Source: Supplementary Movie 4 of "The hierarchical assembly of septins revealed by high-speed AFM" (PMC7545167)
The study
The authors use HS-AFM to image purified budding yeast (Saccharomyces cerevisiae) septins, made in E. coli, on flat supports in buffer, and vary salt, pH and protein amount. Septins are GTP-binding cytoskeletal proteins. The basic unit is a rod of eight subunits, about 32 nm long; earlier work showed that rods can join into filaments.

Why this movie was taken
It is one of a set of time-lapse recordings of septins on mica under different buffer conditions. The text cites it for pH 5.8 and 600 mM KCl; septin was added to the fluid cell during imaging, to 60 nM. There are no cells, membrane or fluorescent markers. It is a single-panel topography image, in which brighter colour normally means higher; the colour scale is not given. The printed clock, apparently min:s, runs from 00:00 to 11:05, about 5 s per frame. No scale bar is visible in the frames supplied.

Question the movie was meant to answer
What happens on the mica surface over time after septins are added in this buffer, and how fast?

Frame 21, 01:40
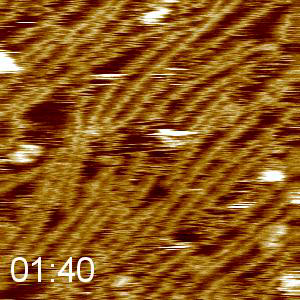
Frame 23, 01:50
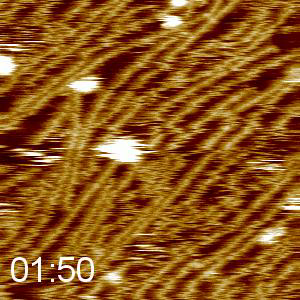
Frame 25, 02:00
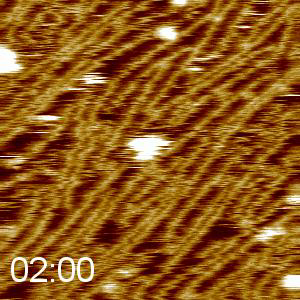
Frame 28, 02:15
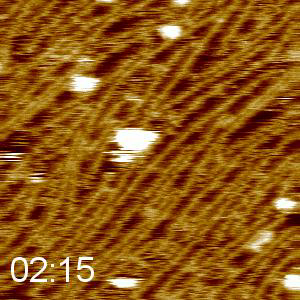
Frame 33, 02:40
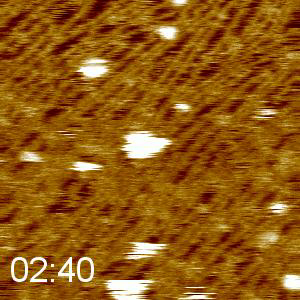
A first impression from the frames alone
Row spacing of the septin array falls to about half between 01:40 and 03:10 while the rows keep their direction. Seen: widely spaced, even rows at 01:40-02:15 are replaced by much finer rows at the same angle by 03:10. My notes estimate an intermediate spacing of about two thirds at 02:55. The fine spacing is still there at 11:05. Inference: new filaments insert between old ones. Random gap filling would give a broad mix of spacings, so the evenness at each stage suggests a preferred separation. Two routes are possible: a stepwise change, with one filament added per groove or loose coiled-coil-spaced neighbours becoming tight neighbours, or a continuous squeeze by repulsive packing. Coiled-coil extensions on some septin subunits are established and could act as spacers, but nothing here shows them.

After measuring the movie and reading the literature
Septin rows pack closer as mica fills up
In one movie, as septins covered mica, the typical gap between neighbouring filament rows shrank by about a third between 01:40 and 03:10 without the rows turning; surface filling is the likeliest cause, but no single filament was caught inserting.

The direct test of the mechanism failed first: in this single movie, rows appear inside wide gaps as often in reversed as in forward time, and kept gaps show no consistent one-way narrowing. What follows describes populations of gaps, not filaments caught inserting.

Septin filaments landing on mica first line up in widely spaced rows and then become a finer array. The first reader saw this correctly, but "halving" overstates it. The leading spatial period falls from 15.9 px in 5 of 6 early frames to 8.1-9.0 px in frames 36-39. Gap by gap, the field median falls only from 14.5 px (733 gaps) to about 10 px (1101 gaps), while gaps below 10.5 px rise from 17% to 50%. The row direction is kept. By the supplement's 400 nm field this peak moves from about 21 to 11 nm; Fig. 2a's bar would make both about 20% larger.

A sharper tip is unlikely to be the whole story: median isolated-row width is steady at 6.2-6.7 px and 8-9 px gaps are resolved before the change. But short gaps double in one 5 s step with a rise in contrast, so image quality contributes. Late persistence is weak: after about 03:25 rows largely vanish and return only patchily.

Plain filling is the likeliest cause (about 65%, inferred). The paper's coverage fit doubles over this interval (my calculation), and it describes filaments growing beside old ones and pairing. Early short gaps tend to avoid one another, as isolated pairs would. Against it, detected gaps rise only about 50%.

The evenness argument has limited support. Early short gaps are scarcer than in one hard-core simulation, but blurred moving filaments were not simulated. A coiled-coil switch is not supported: the fine spacing matches neither published class, and Cdc3 and Cdc12 extensions are dispensable for pairing on mica.

The source paper shows both states in Fig. 2a and plots pairing and coverage; only the spacing numbers are added. One by-product, inferred: its density estimate implies 4.4 nm between rows, whereas visible rows are 11-14 nm apart, so density could be up to about three times too high unless each row is an unresolved pair. None of four other movies holds a comparable fill-in.

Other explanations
1. Continuous squeeze by soft repulsion as main driver (about 15%). For: spectral peak passes intermediate values; in frames 28-34 kept wide gaps narrow more forward (-0.48 +/- 0.14 px) than reversed (-0.09 +/- 0.15); early short gaps are scarcer (17-20%) than in a hard-core simulation with a 7.5 px core at mean 14-16 px (35-39%). Against: no consistent one-way narrowing in the other intervals (-0.26/-0.18; -0.32/-0.77); an 8-9 px class exists early.
2. Tip or image-quality change revealing hidden sub-rows as main driver (about 15%). For: the abrupt rise in short gaps with contrast at frames 33-34. Against: flat median isolated-row width, and 8-9 px gaps resolved by frames 25-28. Each visible row could still hide a 4-5 nm pair, below this movie's resolution.
3. Discrete switch from coiled-coil-held loose to tight neighbours (about 5%). For: loose (15-20 nm) and tight (~5 nm) spacings are known. Against: fine spacing here is 11-14 nm, matching neither; the source finds Cdc3/Cdc12 extensions dispensable for pairing on mica. Untested here: no truncated-septin assembly movie.

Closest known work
Nearest: PMC7545167 (source, opened): same movie; fill-in, pairing and templating reported. Left as new: only the spacing-versus-time numbers. PMC8640212 (review, opened at passages): tight ~5 nm and loose 15-20 nm spacings known, C-domains implicated; not a time course on mica; the 11-14 nm rows here match neither. PMC8099429 (fly septins on lipid, opened at passages): dense arrays of filament pairs 5.7 nm apart by EM. Bertin 2008/2010 and Leonardo 2021 known only as cited in these. Three searches gave no HS-AFM time course of row spacing.

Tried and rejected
Six perpendicular kymographs after lump registration were too jittery to follow rows. The first insertion-tracking script returned no output; a lighter version found no consistent forward bias. Mirrored frames were the noise control. Synthetic fields with known spacing were the positive control: 8.5 and 15 px recovered; but the measure under-reads broad random fields (mean 16 px read as median 11). A strict 8.3 px lattice with random occupancy was rejected for early frames (60-72% short gaps predicted, 17-26% seen). Movies 6 and 7 were measured (medians 4.5-5.5 and 10-10.5 px) but lack a confirmed scale.

